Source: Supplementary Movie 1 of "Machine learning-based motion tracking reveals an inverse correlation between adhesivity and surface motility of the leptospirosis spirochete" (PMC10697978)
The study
The authors place the leptospirosis spirochete Leptospira interrogans on monolayers of cultured kidney cells (rat NRK or dog MDCK) in a chamber slide filled with liquid medium, film it without any fluorescent label, and use image processing to follow individual bacteria.

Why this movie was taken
It is the raw, non-processed input (Step 1) of the image-analysis pipeline. It is a single greyscale panel from a dark-field microscope (40x objective, 5x relay lens), where brightness is scattered light from both the kidney cells and the bacteria; there is no dye or marker. Bacteria were added about 15 min before observation at 23 °C. They are thin spiral cells, about 5-20 µm long and 100-150 nm wide, and may be in the liquid or on the cell surface. Strain and kidney cell line are not stated for this movie. Recordings in the study were made at 30 frames per second; the file repeats images (about 446 distinct of 1337), so real timing is unsure. No clock or scale bar is visible.

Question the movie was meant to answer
What can be seen of the bacteria, and of any movement they make, over the kidney cells in the unprocessed image?

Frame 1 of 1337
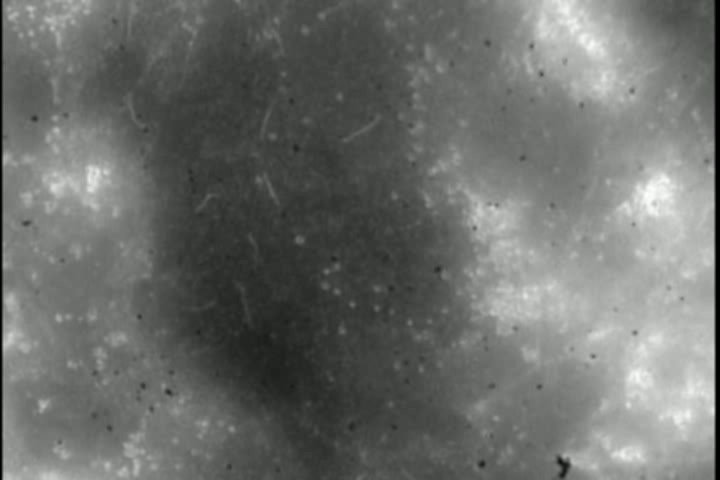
Leptospires are resting on or swimming just above a layer of living kidney cells, about a quarter of an hour after being added. Each is a thin helical cell driven from inside: from other work, one flagellum anchored near each end lies in the periplasm, under the outer membrane, and its rotation rolls the cell body and bends the ends into a hook or a spiral. Leptospires can swim through liquid this way, and they can also crawl when adhesins on the outer membrane grip a surface as the body rolls. In infection they reach the kidney tubules, so the balance between swimming, attaching and crawling on kidney epithelium probably influences colonization. That behaviour is what the tracking is meant to measure.

In this frame, at least seven slender bacteria stand out over a weakly scattering part of the monolayer. They point in different directions and lie apart, with no sign of clumping. Some are nearly straight and others curved or bent near one end, which fits flexible, flagellum-shaped cells but does not prove rotation. The kidney cells' granules, probably vesicles and other organelles, scatter strongly around them and could hide further bacteria. One still cannot separate attached cells from swimming ones.

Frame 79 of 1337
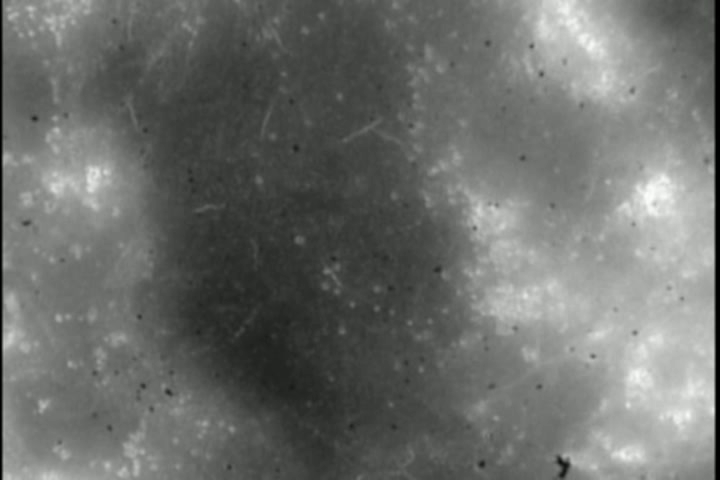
The leptospires are not all doing the same thing: some move over the kidney cells while neighbours stay put, so passive drift in the medium cannot explain the motion. One bacterium in the weakly scattering area travels about three body lengths, slows, then halts among a small group of granules and holds there. It stays fairly well focused on the way, which suits crawling or swimming close to the surface; the halt probably reflects adhesion or an obstacle.

Another, nearer the strongly scattering cell, moves a short way toward it as a straight rod, then comes back bent. That reversal fits the two periplasmic flagella changing their rotation, though the rotation itself is not resolved. A third, fainter cell swings to a new orientation with little net travel, perhaps pivoting about a tethered point.

Two leptospires above them keep place and angle, so they are probably attached, and another has appeared beside one of them. Speeds cannot be calculated because the timing is uncertain.

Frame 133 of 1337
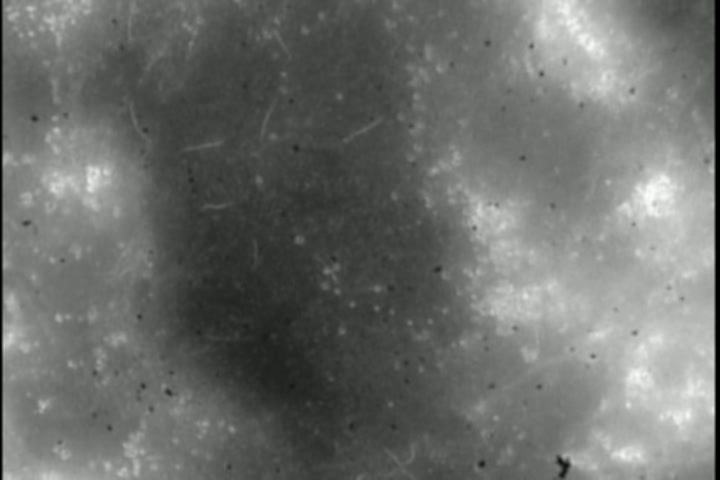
One leptospire crosses the weakly scattering area while its neighbours stay put, so it is driving itself rather than drifting. This is the cell that had appeared beside one of the two stationary bacteria. It passes across that bacterium, then across the second, and continues toward the strongly scattering cell on the far side, covering roughly four to five body lengths without a clear pause or reversal. Its axis tilts one way and then the other, so the path bends. Neither stationary leptospire shifts as it passes, which supports their being attached; the mover may simply be passing in the liquid above them. Its continued focus keeps it near the surface but cannot separate crawling from near-surface swimming.

Lower down, a faint cell swings from a diagonal to a flatter position with little travel, probably pivoting about a loose contact. The short, bent cell above it changes its curvature and creeps slightly, perhaps from flagellar rotation with poor traction. The leptospire among the granules becomes hard to trace, so whether it left is unclear.

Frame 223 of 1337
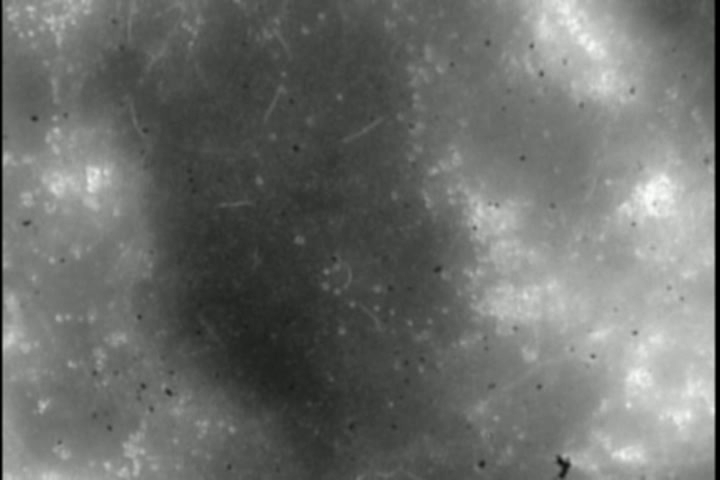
Leptospires here alternate between travelling, reversing and holding still, so a stationary cell need not be permanently stuck. The long-distance mover goes a little further, bends its leading end into a hook, then backs out the way it came without turning around. It bends sharply past a granule, then swims or crawls about five lengths to the granule group, where it slows, swings its axis and curls into a C, perhaps on contact. In other work the ends of leptospires switch between hook and spiral shapes, and this asymmetry sets the direction of travel (PMC7434897), so the hook at the turning point fits a change in flagellar rotation, which is not resolved here.

The leptospire among the granules had not left: it shows again as a clear rod, slides out by roughly a body length, then halts just beyond, which suits brief, reversible adhesion. Of the two "attached" bacteria, one holds firm, but the other finally shifts about a third of a length along its own axis, as a crawling or slipping cell would.

The short, bent cell straightens, advances about one length, then backs up about half that without turning around, another reversal.

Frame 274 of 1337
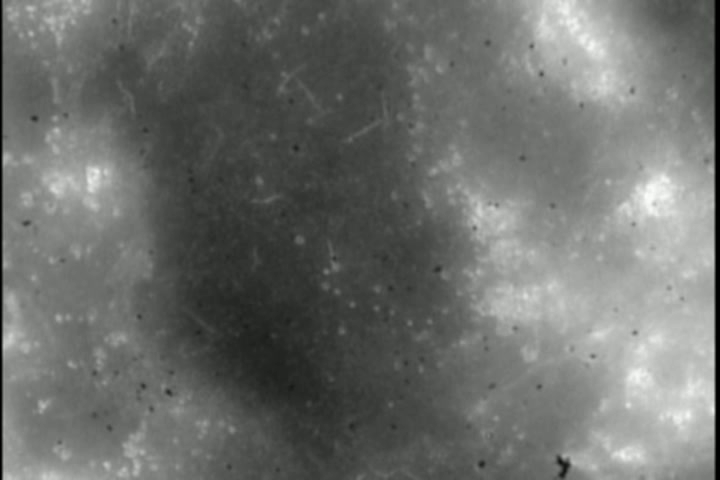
Contact with the granules does not trap these leptospires: they leave, and some retrace their path. The cell curled into a C uncurls, crosses the granules and travels about four body lengths, first toward the strongly scattering cell and then along its edge. It straightens on the way and slows near the end of the firmly held leptospire, which does not move.

The rod that had halted just beyond the granules first stays near its place, then slides back through them and emerges on the other side without turning around. The short cell likewise backs up slightly, then advances about a body length and bends again. Moving either end first suits a spirochete with a flagellar motor at each end, probably after a change in their rotation.

The leptospire that had shifted by a third moves on along its axis, by roughly one length, then stops at a granule, so its attachment was at most temporary. A rod that had rested beyond it, at another granule cluster, since the start then lets go, slides straight across it and emerges beside it, without moving it. Long holds can therefore also end abruptly. Crawling and near-surface swimming remain indistinguishable.

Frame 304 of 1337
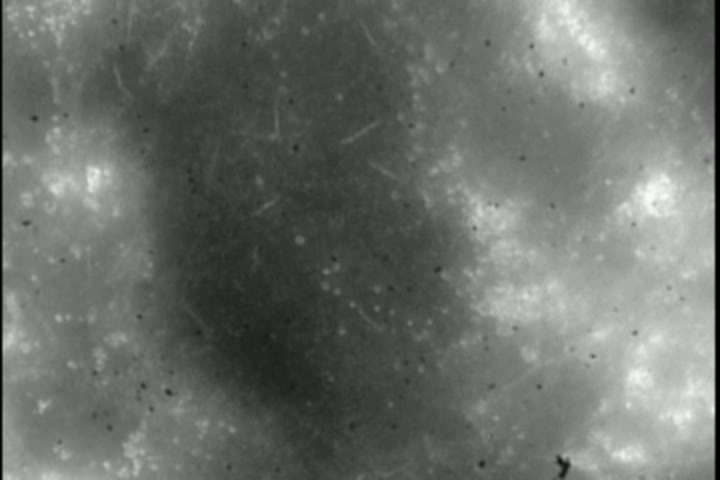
Leptospires that had been holding still release and move again, each along its own long axis and in a different direction, so each is powering its own run. The rod among the granules first noses slightly outward, then backs through them and comes clear on the far side, about two body lengths away, at the spot where it had halted before. This second reversal at the same place supports a brief, reversible grip and a switch in flagellar rotation, though neither is resolved.

The leptospire stopped at a granule swings upright, slides back about one length, and holds again where it had been held at the start. Two cells thus return to sites they had left, which suits reversal along one track or particular patches where they grip best. The rod beside it travels about three lengths, passing the tip of the firmly held cell, which barely shifts, so contact between bacteria neither stops one nor dislodges the other. The former C-shaped cell did not settle: it continues one to two lengths along the edge of the strongly scattering cell.

The short cell straightens and tilts in place, probably pivoting on a loose contact. Whether the runners crawl or swim just above the kidney cells is still unclear.

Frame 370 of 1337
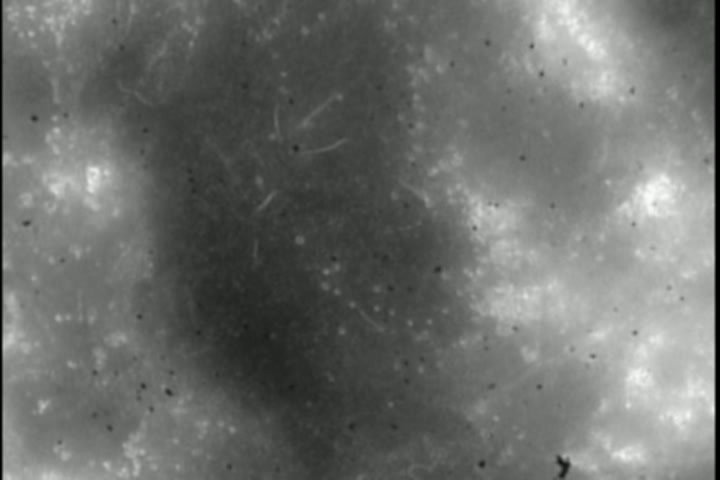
Leptospires repeatedly reverse at close quarters, going back and forth over the same patch of kidney cell rather than running straight, and even the one called firmly held lets go. That cell, still since the start, slides almost one length along its axis early on and then holds again, so its grip was long-lived but reversible. The rod that had passed its tip reverses and comes back about one length until their ends overlap, then backs away without turning around, going one to two lengths to the granules at the edge of the strongly scattering cell. The formerly firm cell then stays put while its body bends, so the overlap does not drag it away; whether the two truly touch is unclear.

The short cell also shuttles, advancing about one length and returning nearly to its start at a steeper angle. This probably reflects switching flagellar rotation, perhaps combined with a weak hold on the surface.

Another rod glides in over the granular edge of the strongly scattering cell, covers nearly three lengths and ends beside the upright cell. The upright cell and the rod among the granules hold their places throughout, again ruling out bulk flow. Crawling is still not separable from near-surface swimming.

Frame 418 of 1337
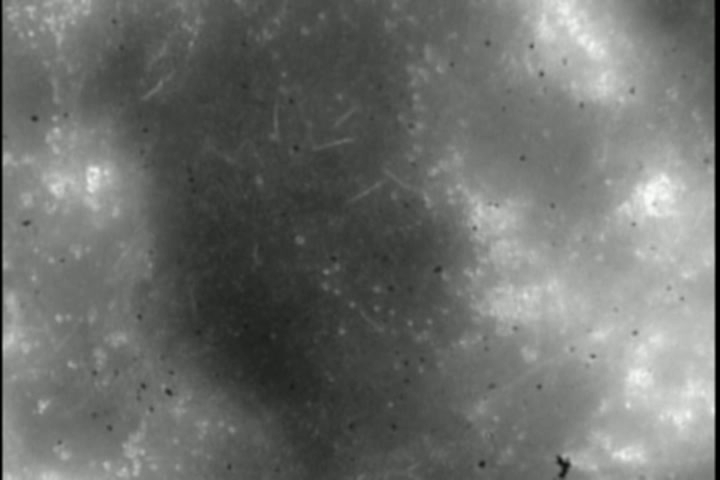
Leptospires that were shuttling or holding can switch into sustained runs, so these look like changeable states rather than separate kinds of cell. The short cell abandons its back-and-forth, swings slightly flatter, then travels about four of its own lengths up past the straightening, nearly stationary neighbour. It passes across that neighbour without visibly dragging it, probably at a slightly different height or over a firmly attached body.

A longer rod that began beside the upright cell takes a wide U-turn. Its body bends into an arc as it heads down, crosses the short cell's path, then curves toward the strongly scattering cell and straightens near another leptospire's tip. The matching bend of body and path suggests that this flexible cell steers as its ends bend, though flagellar rotation remains unresolved.

The upright cell slides about half a length along its axis and returns, so its hold is not rigid. This looks like reversal with weak traction, but crawling is not proven.

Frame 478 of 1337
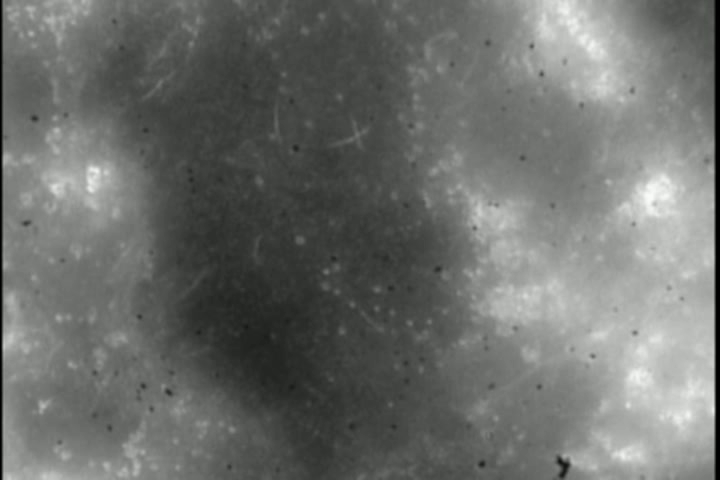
Leptospires are exchanging places around the strongly scattering kidney cell, crossing one another without being stopped. The long rod that had made the U-turn runs straight over the leptospire whose tip it had reached, then bends upward and travels three or more lengths over the granular cell, becoming faint but remaining visible. The crossed cell leaves the other way along its own axis, so neither drags the other. After about one length it meets the formerly stationary neighbour, swings steeper, slides across it and slows to a near halt, forming a cross. This may be a brief hold on the surface or on the neighbour, since overlap alone cannot prove contact. The neighbour had earlier slid more than half a length back toward the place it first held, then stays put.

The short cell continues its run up into the granules, passes through them and comes out beyond as an arc, so granules that held other cells do not stop this one. Its bending there may reflect contact or a change in flagellar rotation. The upright cell keeps its place and bends slightly, so flow remains an unlikely cause.

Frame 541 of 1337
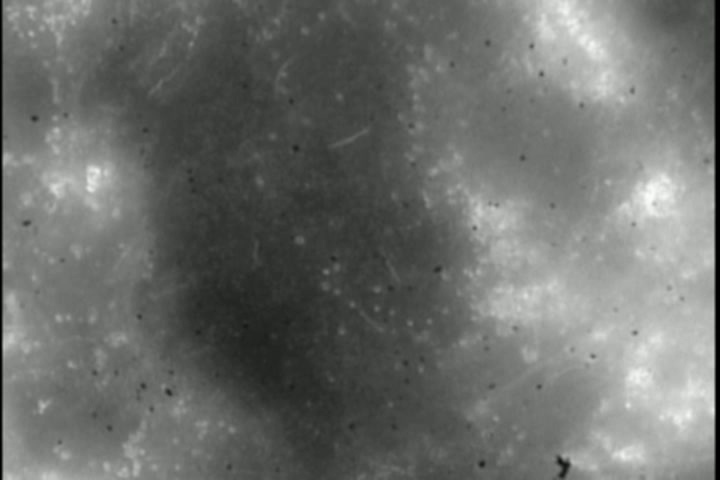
Leptospires that meet here disengage, so the cross was a passing encounter. The steep cell slips slowly along its axis at first. It then backs out on the side from which it had come, without turning around, and speeds up, covering about three lengths in all, with its axis tilting further before it slows among sparse granules. This reversal fits a switch in flagellar rotation, which is not resolved. The neighbour stays close to its place, flexes into an arc as the other leaves, then straightens. It was not dragged away, which suits either a firm hold on the kidney cell or the two lying at different heights. Its flexing fits torque from the periplasmic flagella with little net travel.

The upright cell, still for most of the interval, abruptly slides about one length along its axis to the same few granules where it had stopped once before, curls around them and holds. Contact there may bend it, though a change in flagellar rotation could do the same.

The faint diagonal cell swings flatter with little travel, probably on a loose tether. The arched cell beyond the granules is lost from view. Crawling still cannot be separated from near-surface swimming.

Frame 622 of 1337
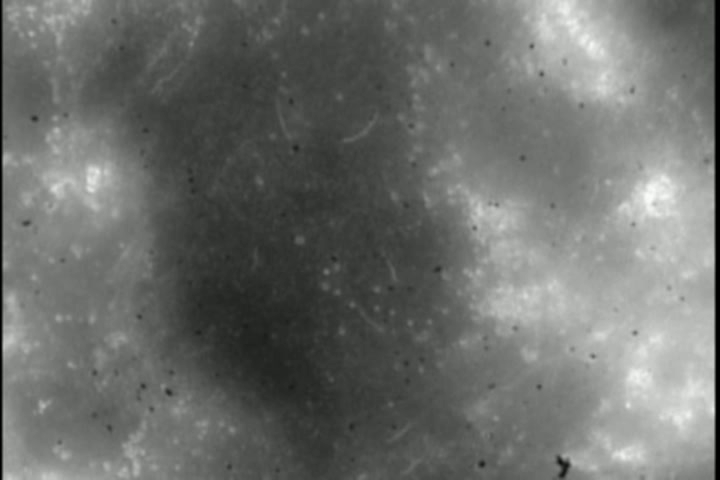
The leptospire curled around the granules lets go and goes back the way it came, so this contact also held it only briefly. It stays curled at first, then straightens, slides about one length along its axis away from the granules and stops as a shallow arc near the place it had left. The granules do not move with it. Returning without a U-turn suits a switch in flagellar rotation and a reversible grip, although the grip and the rotation are not resolved.

The neighbour that was crossed earlier bends from straight to a clear arc and edges along by less than half a length. It bends with no other leptospire visibly touching it, so its own flagellar torque, acting against a partial hold on the kidney cell, is the likelier cause.

A faint, defocused cell swings from nearly flat to steep with little travel, probably tethered near one end. Well below the granules, another rod emerges from the granular background of the strongly scattering cell and glides about two lengths along its axis, in one direction. Several others hold their places, including the one that left the cross, so flow remains unlikely.

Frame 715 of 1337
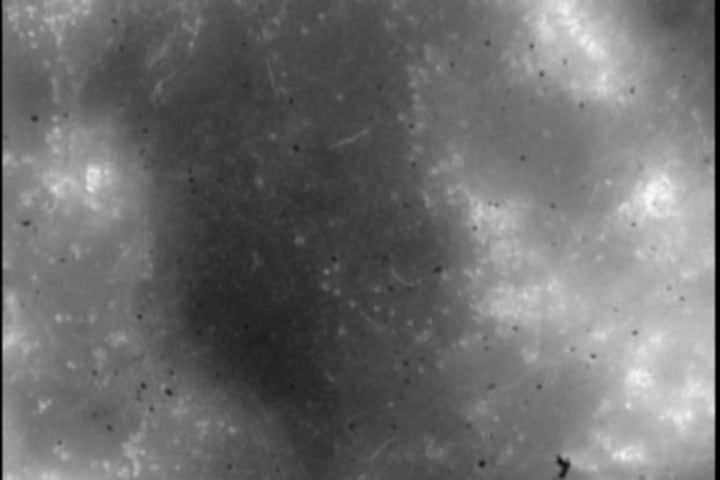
Several leptospires make short moves and then hold again, with their bodies changing shape independently, so each seems powered from within and only intermittently gripped by the kidney cell surface. The upright, shallowly arched cell waits, then abruptly slides about one length along its axis back to the granules it had just left, straightens, and stays there for the rest of the interval. Repeated exchange between the same two places suits holds that give way under flagellar torque, with the direction of rotation switching in between.

The neighbour keeps its arc through most of this, then straightens late while slipping roughly a third of a length, which supports only a partial hold. The smaller leptospire that had left the cross does the opposite: it bends from a steep rod into an open curve with its lower end displaced, then holds. The rod well below glides on by about one length and stops.

A faint, defocused cell appears to keep sweeping round, from steep to nearly flat on the other side, before fading, probably tethered or turning slightly above the layer. Crawling remains unproven.

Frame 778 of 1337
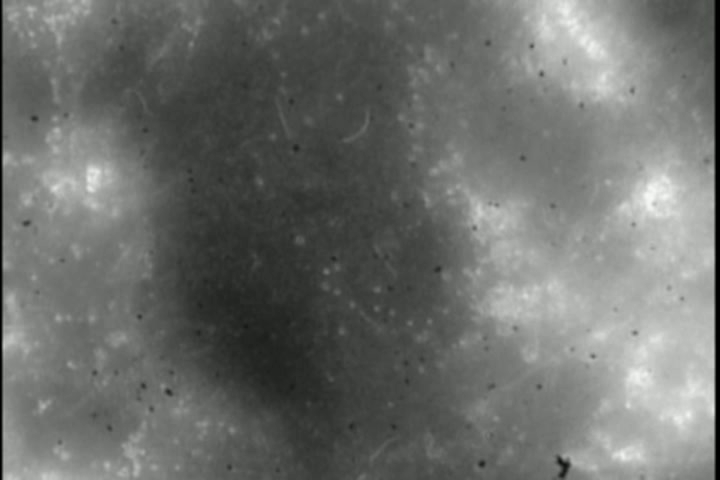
Leptospires keep alternating between slipping and holding, and their bodies bend while they are nearly stationary, as expected if the periplasmic flagella keep producing torque against a partial grip. The neighbour slides about half a length along its axis, slips back without turning, then bends into a deep arc that it keeps to the end. The upright cell waits at the granules, then slides about one length away from them, opposite to its previous slip, and stops near the place it had left. It is shuttling between two sites on one line rather than advancing, which points to reversed flagellar rotation between holds, not just a grip giving way.

The smaller curved cell straightens through a brief wavy shape, shifts slightly and dims, perhaps by lifting out of focus. On the opposite side, a leptospire at a kidney cell's granular edge moves a short way, curled at its lower end, and later shows the bend at its upper end instead. This probably reflects a change in flagellar rotation, though rotation is not resolved. A diagonal rod beside the granules holds throughout, again arguing against flow. Crawling remains unproven.

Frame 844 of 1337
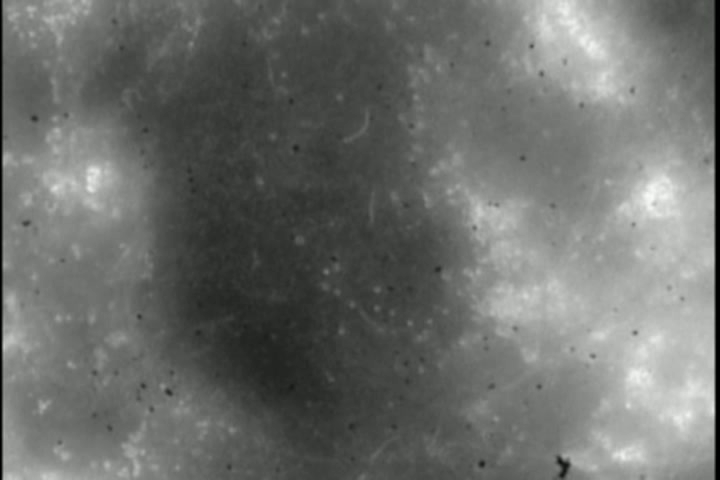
Leptospires sharing the same patch of kidney cell are in different states of traction: one shuttles, one creeps, and one stays gripped. The upright cell soon slides about one length along its axis, back to the granules, then holds for the rest of the interval, another leg of its back-and-forth. In other work some leptospires crawling on kidney cells reverse so often that they gain little ground, while others persist in one direction (PMC7419657), and this cell resembles the first kind, although crawling is not shown. The arched neighbour keeps both its place and its deep arc throughout, so a strong bend need not produce travel; it is probably held to the surface.

The smaller cell, which had dimmed, sharpens, bends at its lower end and swings from diagonal to nearly upright. After the first shift it creeps along its axis, gaining about one length overall. This slower progress suits crawling or partly gripped swimming near the surface, as its flagella work against drag.

Later, a faint, defocused cell appears over the weakly scattering area and stays near one place, and a second comes into view farther from the granules, both probably higher in the liquid. The diagonal rod beside the granules holds, so flow remains unlikely.

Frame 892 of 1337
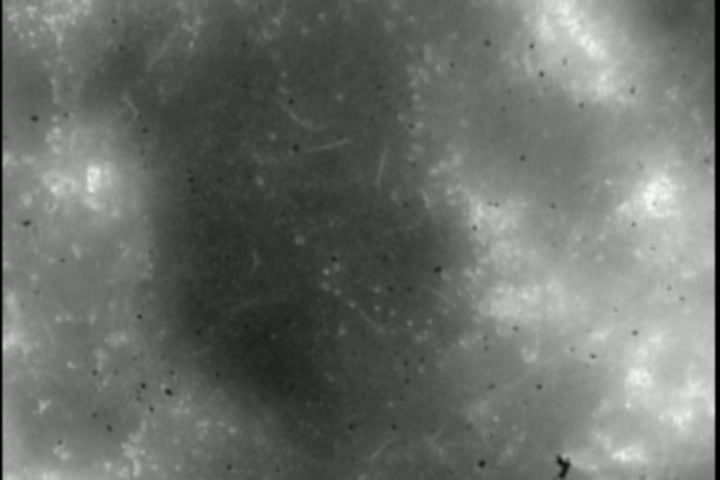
Leptospires here show both steady creeping and stop-and-release, two patterns expected when flagellar torque works against grips of different strength. The nearly upright rod, the smaller cell that had been creeping, continues along its axis toward the level of the arched neighbour. It gains about one length, mostly in the first two thirds of the interval, then nearly stops.

The arched neighbour holds its deep bend for most of this, then flattens late and moves more than half a length into the weakly scattering area, ending almost straight. Straightening as it departs suggests that a hold gave way, though a flagellar switch could also unbend it.

On its far side, the upright cell that has been shuttling leaves the granules again: it advances about one length, bending into a broad arc as it goes, and then stops. The faint cell that was holding fades, while the second one sharpens and moves about one length toward the granules, probably descending or swimming higher. The diagonal rod still holds, so flow remains unlikely; the steady creep suits crawling without proving it.

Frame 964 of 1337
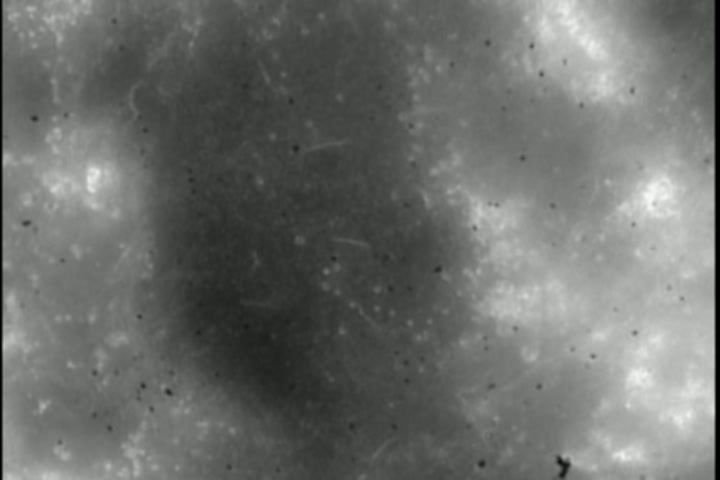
Leptospires that had paused release again while a neighbour bends without leaving, so holding still remains a temporary state. The arched upright cell beyond the neighbour straightens and slides along its axis by roughly one length early on, back to the granules it has visited several times, and holds there. Its flagellar torque seems to overcome one weak grip before another forms at a familiar site. The neighbour keeps its place, bends briefly and straightens, which fits torque without traction.

The upright rod that had nearly stopped resumes: it tilts, bends and moves about one length into the granules at the strongly scattering cell's edge, where background scatter hides it. Another leptospire makes the opposite trip, leaving the granular background for the weakly scattering area. It covers nearly three lengths, slowing midway and then speeding up as it swings flatter. Its sharper outline partly reflects the darker background.

At the opposite granular edge, a leptospire curls into a hook with little travel. The diagonal rod still holds, so flow remains unlikely; crawling is still unproven.

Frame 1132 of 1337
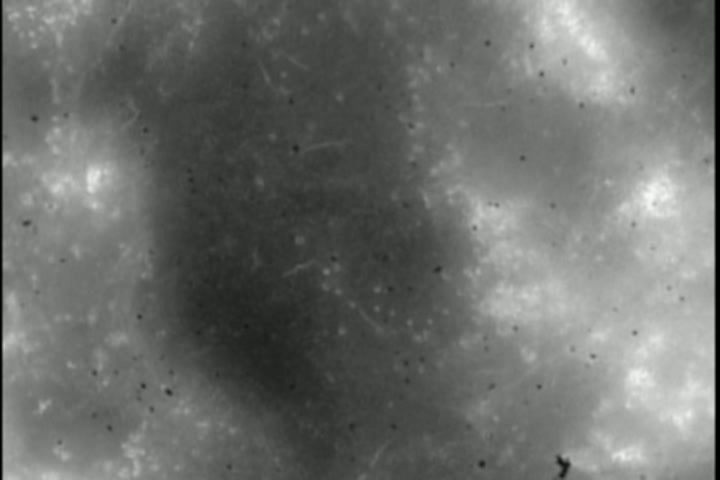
Leptospires still reverse and reorient within a small patch of kidney cell, while another runs on over the same area, so persistence differs between cells at one moment. The nearly flat rod in the weakly scattering area first slides quickly across a single granule, about two lengths in all, then bends into an arc and pauses. It next straightens and returns on a lower line without an evident U-turn, reaches the granule cluster, swings upright with a bent end, and finally swings round diagonally beside the cluster. This sequence fits a flagellar switch followed by pivoting on a weak contact, though neither is resolved.

Late on, another rod emerges from over the strongly scattering cell, crosses its granular edge and runs about four lengths along its axis over the weakly scattering area, passing above the nearly flat neighbour without a stop or reversal. A faint flat leptospire near the strongly scattering cell waits, then slips roughly one length. The hooked cell at the opposite granular edge uncurls into a kinked shape with little travel, while the upright cell at its granules, the neighbour and the diagonal rod stay put, again arguing against flow. Crawling remains unproven.

